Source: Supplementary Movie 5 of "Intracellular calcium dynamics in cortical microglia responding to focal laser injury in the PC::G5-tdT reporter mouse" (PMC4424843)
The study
The authors image microglia in the superficial cortex of living, isoflurane-anaesthetised adult mice through a cranial window by two-photon microscopy, make a small laser injury, and follow cell processes and intracellular calcium, with or without earlier peripheral inflammation caused by subcutaneous LPS.

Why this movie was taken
It belongs to the LPS time series; this mouse was imaged 1 month after a single LPS injection. Aif1(Iba1)-IRES-Cre; PC::G5-tdT mice express tdTomato (apparently red; cell shape) and the calcium indicator GCaMP5G (apparently green; brighter when calcium rises) in microglia. Single panel, both channels overlaid. The paper says injury sites appear as a bright autofluorescent sphere, 10-15 µm wide; the bright yellow-green central body is probably this. Sessions usually lasted 20 min at 8 s per frame; timing and scale of this file are not stated. tdTomato bleaches gradually.

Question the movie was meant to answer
One month after LPS, what do microglial shape, processes and calcium signal do around a focal laser injury?

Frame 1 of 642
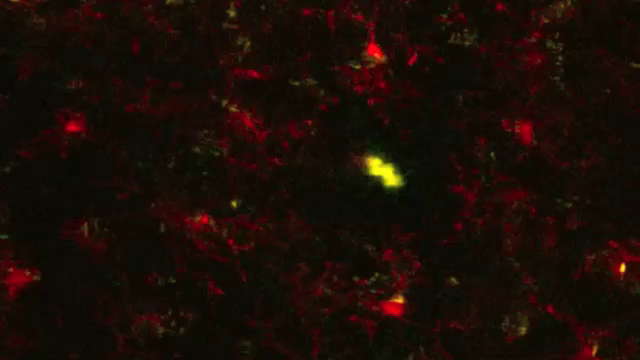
Microglia, the resident immune cells of the brain, tile the superficial cortex here, each small soma holding its own territory with fine branched processes. In healthy cortex these processes constantly extend and retract. When cells nearby are damaged, leaking ATP is known to act on microglial P2Y12 receptors and steer the processes to the wound, usually while the somata stay put. The same purinergic signals can raise intracellular calcium, by release from stores or entry through channels, which GCaMP5G would report while tdTomato shows cell shape. The experiment asks how this response looks a month after LPS, when peripheral inflammation should have subsided but may have left microglia altered.

At the start, the laser injury is probably already made: an intense two-lobed body, most likely autofluorescent damaged tissue, since it is bright in both channels. Around it lies a zone nearly empty of tdTomato processes, so microglia have not yet enclosed the wound; the zone could also partly be a gap between territories or bleached tissue. Well-separated somata surround it with patchy, thin arbors. Most show little GCaMP5G signal, suggesting low calcium; the few small dual-channel spots, such as one in a distant cell, could be local calcium or autofluorescent granules.

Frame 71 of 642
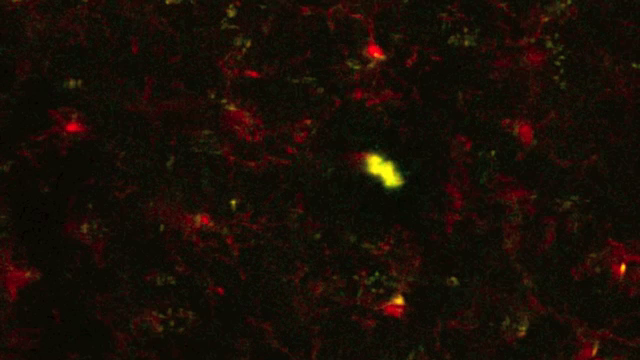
The microglia have already begun a directed response, moving fine processes toward the wound from several territories. On one flank, scattered process clumps facing the lesion line up into an upright band and shift inward by about a quarter of the injury body's length, and the tips below the nearest soma advance about as far. Inward movement on separate sides at a similar pace fits chemotaxis up an ATP gradient, in which actin-driven tips extend while the cell body stays put. Normal surveillance, in which tips extend and retract without a shared direction, explains it less well. The process-poor zone narrows but persists, and the somata hold their positions.

A faint tdTomato patch against one end of the injury body, present from the start, becomes slightly clearer. It may be an early process contact or spreading autofluorescence.

No calcium wave appears in GCaMP5G. The dual-channel spots in the distant cells stay in place throughout, which makes autofluorescent granules more likely than brief calcium transients, though sustained local calcium remains possible.

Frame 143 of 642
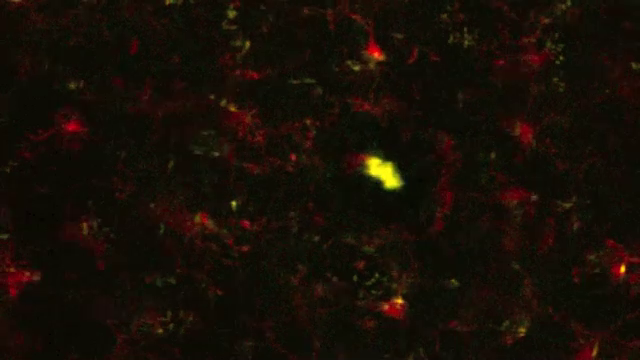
The microglia keep up the directed response, with processes now closing on the wound from nearly every side. The upright band on one flank moves inward by another quarter of an injury length and consolidates into a nearly continuous front facing the lesion. Below the nearest soma, the tips form a band that comes closer by a similar amount, and finer processes from the lower soma's side do the same; on the flank opposite the upright band, processes edge in less clearly. Such even convergence from separate territories makes random surveillance an unlikely explanation and favours a shared diffusible cue, probably ATP/ADP acting through P2Y12 and driving actin-based extension. The somata stay anchored, so cells are redeploying their arbors rather than migrating.

A process-poor gap, still about one injury length wide, separates the fronts from the damaged core, so containment is incomplete. The tdTomato patch touching the core persists without spreading around it.

GCaMP5G shows no clear calcium rise accompanying this advance, although brief or weak transients in thin processes could be missed.

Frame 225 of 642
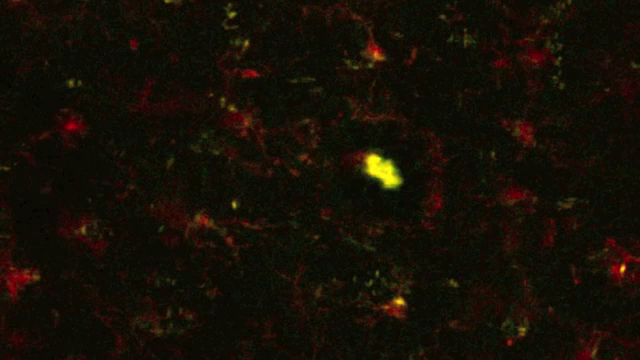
The microglia are joining separate process fronts into a loose ring, each cell still reaching in from its own territory. The flank front keeps creeping toward the injury at a slow, steady pace. The band below the nearest soma spreads sideways into an arc whose end approaches that front, while a thin stalk linking band to soma becomes easier to see. On the opposite side, a lower cell aligns a long, thin process toward the wound. This pattern fits actin-driven tips fed by a stationary cell body and following a shared purinergic gradient, rather than migration, as the somata remain anchored.

The process-free zone narrows but stays open, and the tdTomato patch at the core does not spread, so it is still not a growing contact site.

GCaMP5G shows no wave along the advancing processes. The dual-channel spot on the soma below the wound looks slightly larger, possibly from a modest calcium rise, though tdTomato bleaching or a focus shift could also alter it.

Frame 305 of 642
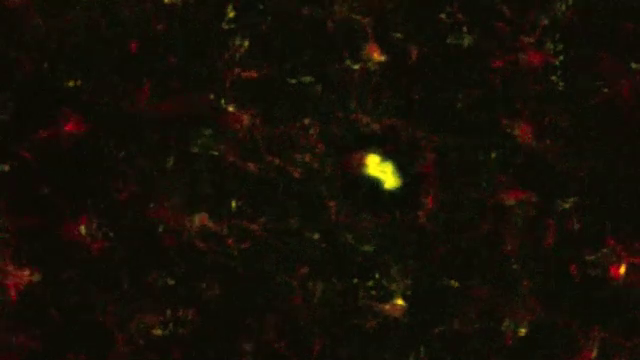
The microglia keep tightening their ring of processes, now adding a compact front on the side facing away from the upright band. There, a small tdTomato-labelled patch stretches into a short, upright process and moves steadily toward the injury, with faint fragments hinting at a link beneath the wound. The upright band and the arc below the nearest soma also edge inward, while the somata stay in place. Similar slow advance from separate territories fits tips still climbing a purinergic gradient, so the damaged tissue is probably still releasing ATP or a similar cue. The ring remains patchy and a process-free gap, now under one injury length, separates it from the core, so no contact or engulfment is visible.

GCaMP5G shows no clear transient in the fronts. The spot on the soma below the wound remains enlarged while that soma's tdTomato dims, and the GCaMP5G channel has crept up slowly in most other somata too. A slow change shared by separate cells is more likely loss of overlapping tdTomato than a calcium signal in one cell, though a gradual calcium drift cannot be excluded.

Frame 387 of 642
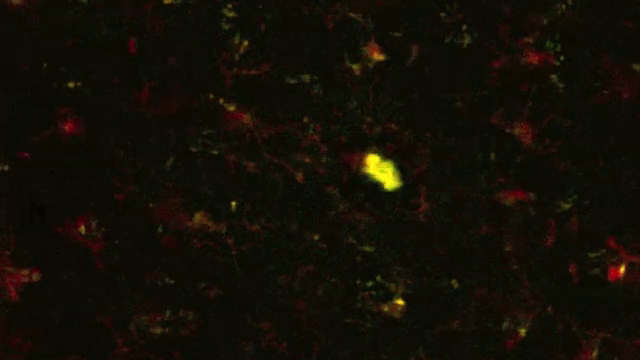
The microglia are still drawing their process ring inward, but no longer evenly. The upright band comes about a fifth of an injury length closer, leaving a gap of roughly half an injury length, while it thins into a faint upper part and a compact lower clump. Processes below the wound, toward the opposite flank, advance about as far, whereas the arc under the nearest soma gains less. On that opposite flank, a cell's patchy arbor now appears as a thin, straight process ending in a small swelling, and this tip hardly advances. In other injuries, such bulbous tips mark processes that extend toward ATP, so this one may be pausing or meeting a shallower gradient. Bleached tdTomato could also have erased finer branches there and in the band, so thinning alone does not prove retraction. A fine process below the soma above the wound becomes discernible, pointing toward it, perhaps another recruited arm.

The somata remain anchored and most tips are still separated from the core, so containment remains incomplete. GCaMP5G shows no abrupt or travelling rise along the moving processes, and the somatic spots persist in place, again favouring autofluorescence.

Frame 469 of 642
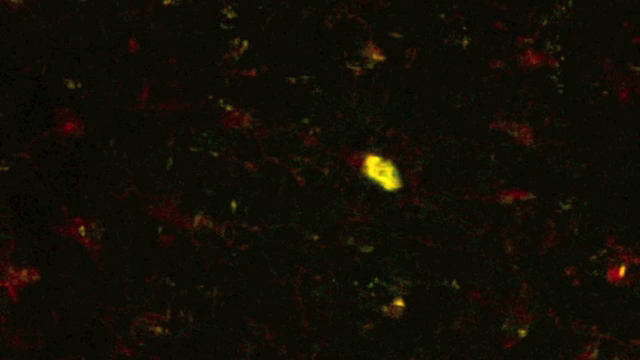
The microglia's processes keep advancing, and on the upright-band side they now come close to the damaged core. The band dims and breaks into fragments, but the fragments lie nearer the injury than before, the gap there shrinking to about a third of an injury length, so fragmentation here goes with continued advance and tdTomato loss rather than retraction. Fine processes on the side between the band and the lower soma catch up over the same period. The bulb-tipped process on the opposite flank is the exception, holding its position to within a small shift. Tips at different distances therefore behave differently, which suggests a local limit or a shallower gradient for that process rather than the end of the cue.

The soma behind the band now shows a thin, tapering process aimed at the wound and roughly in line with the fragments, so that cell may supply part of the front.

The injury body's notch partly fills in, mainly with tdTomato and without a matching GCaMP5G-channel increase, which fits processes entering it better than spreading autofluorescence. The patch at the other end stays in place. GCaMP5G again shows no wave or abrupt rise, so the advance proceeds without a detectable calcium signal.

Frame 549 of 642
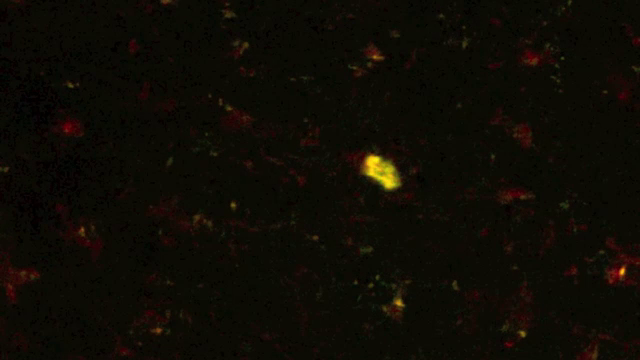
The microglia now bring processes up against the injury on much of its circumference. On the upright-band side, short tdTomato-labelled branches curve along the core's edge and around its lower end, and the rim facing the lower soma also gains tdTomato, so the ring has closed to apparent contact there. This fits tips that have reached the source of the cue and are spreading along it, a barrier-like enclosure. A single optical plane cannot show whether they touch, wrap or engulf the debris. On the lower part of the opposite flank a gap of about half an injury length remains, and the bulb-tipped process still holds its place, so containment is uneven. The tdTomato patch at one end does not spread and masks any contact there.

The tapering process from the soma behind the band becomes faint and broken. tdTomato also dims in distant arbors, so bleaching probably accounts for much of this loss, with retraction or a focus shift still possible. A neighbouring soma gradually changes outline as its wound-facing side separates into a compact body and a small fragment, perhaps local remodelling of its arbor.

GCaMP5G shows no wave or abrupt rise, and the somatic spots persist, so arrival at the wound has no visible calcium signature.

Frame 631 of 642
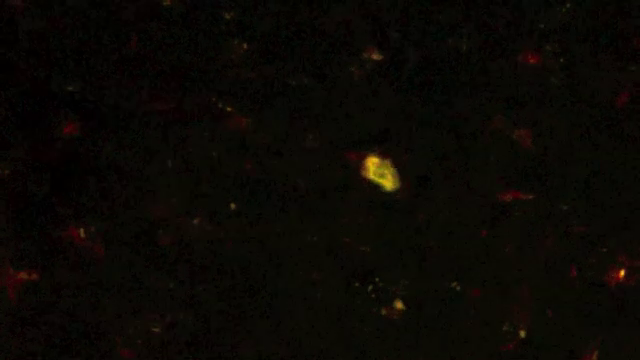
The microglia keep their somata in place to the end, but their processes can no longer be followed well enough to judge how the enclosure changes. A thin tdTomato rim stays against the core, clearest around its lower end early in this stretch, while the bulb-tipped process on the opposite flank and the remaining arcs fade almost completely without visibly drawing back toward their cells. Distant arbors, the background and the autofluorescent core dim over the same period, in both channels, so tdTomato bleaching is joined by a general loss of signal, perhaps a focus drift, which explains the fading better than coordinated retraction. The soma behind the former band appears slimmer, probably because its faint edges are lost.

The injury body looks darker inside as it dims out of display saturation, with the tdTomato patch still at one end, so this texture is weak evidence for any change in the debris.

GCaMP5G shows no wave or abrupt rise. The compact dual-channel spots outlast the fine processes, again favouring autofluorescent granules. In this mouse, one month after LPS, processes converged without detectable widespread calcium signalling, though brief local transients could be missed.

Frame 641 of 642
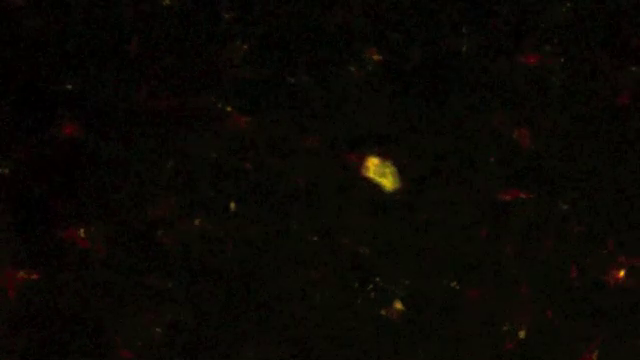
The microglia show no visible response over these last few frames: every soma that can still be followed, including the slim one behind the former upright band, stays put, and no new process appears at the wound. This stretch is too short, and tdTomato too faint, to show whether the processes around the core persist. It does show that no soma is moving into the lesion as the recording ends, in keeping with a response carried by processes rather than migrating cells.

The injury body keeps its shape, and the tdTomato patch remains at its end without spreading. The darker interior noted last time is less distinct now, so it should not be read as clearance or engulfment.

GCaMP5G still shows no wave or sustained rise, and the dual-channel spots persist in place, most likely as autofluorescent granules. Without a matched recording from an untreated mouse, nothing here can be attributed to the earlier LPS.

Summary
Microglia survey cortex with motile processes. In other work, ATP/ADP from damaged tissue guides these through P2Y12, and the tips advance by actin assembly while the somata stay put. That pathway was not tested here.

At frame 1 the injury lies in a process-poor zone. By frame 71 neighbouring microglia are already moving processes inward from several sides, most clearly as an upright band on one flank. The gap there shrinks from about 1.6 injury lengths at the start to one by frame 143, half by 387 and a third by 469, with only modest slowing. By about 509 to 549 tdTomato-labelled branches lie against the core on the band side and around its lower end, while a gap remains on the lower part of the opposite flank, where one bulb-tipped process stalls from about 387. No soma visibly migrates. After 549 processes become too faint to follow, through tdTomato bleaching plus a general loss of signal. The file appears to hold about 150 distinct images; at the usual 8 s interval it would span 20 min, and an injury body 10-15 µm long would put the advance near 1 µm per minute.

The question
The movie answers partly. One month after LPS, microglia around the injury still send processes toward it from several territories and bring them up to much of its edge, with their somata in place (frames 71, 143, 387 and 549). One optical plane cannot separate contact from wrapping or engulfment. In other cortical laser lesions somata were followed migrating over hours to days (PMC13476746), so this recording is too short to exclude later migration.

GCaMP5G shows no wave or process-shaped rise. Another movie of the paper (Video3) does show a clear rise in processes near its injury, so a signal of that size would have been seen here. A slow brightening shared by most somata as tdTomato fades is probably not calcium. The bright spots persist to frame 641 and are probably autofluorescent granules, which occur in microglial lysosomes even in young mice (PMC8973892); brief or weak transients could be missed. The authors' laboratory later reported that calcium responses to laser lesions stay low to undetectable for at least a month after one LPS dose, against 67% of responding cells at 12 h (PMC5713335). This movie agrees, but one mouse without a matched untreated recording cannot show that LPS caused it.

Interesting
1. A tdTomato patch beside one end of the injury body is present from frame 1, brightens slightly by about frame 225 and stays to 641 without spreading. It could be an early, stable process contact, or damaged tissue. Confidence is low. Z-stacks and later Iba1 staining at the same site would distinguish them.

2. The soma behind the upright band is diffuse at frame 1 and compact and elongated by about frame 225; it keeps its tdTomato to about frame 345 while the somata above and below the wound lose theirs. It could be a microglial cell consolidating, or one drifting into focus. I am confident of the change but not its cause; volumetric imaging with a stable vascular reference would test it.

3. The injury body's notch fills with tdTomato from about frame 387, without a matching GCaMP5G-channel rise, as the processes arrive. Processes entering the debris are the likeliest cause, with moderate confidence. The mottled interior seen later appears as the core dims out of saturation, so it is weak evidence. Spectral imaging, the same injury in unlabelled mice, and CD68 staining for phagocytic microglia would help.

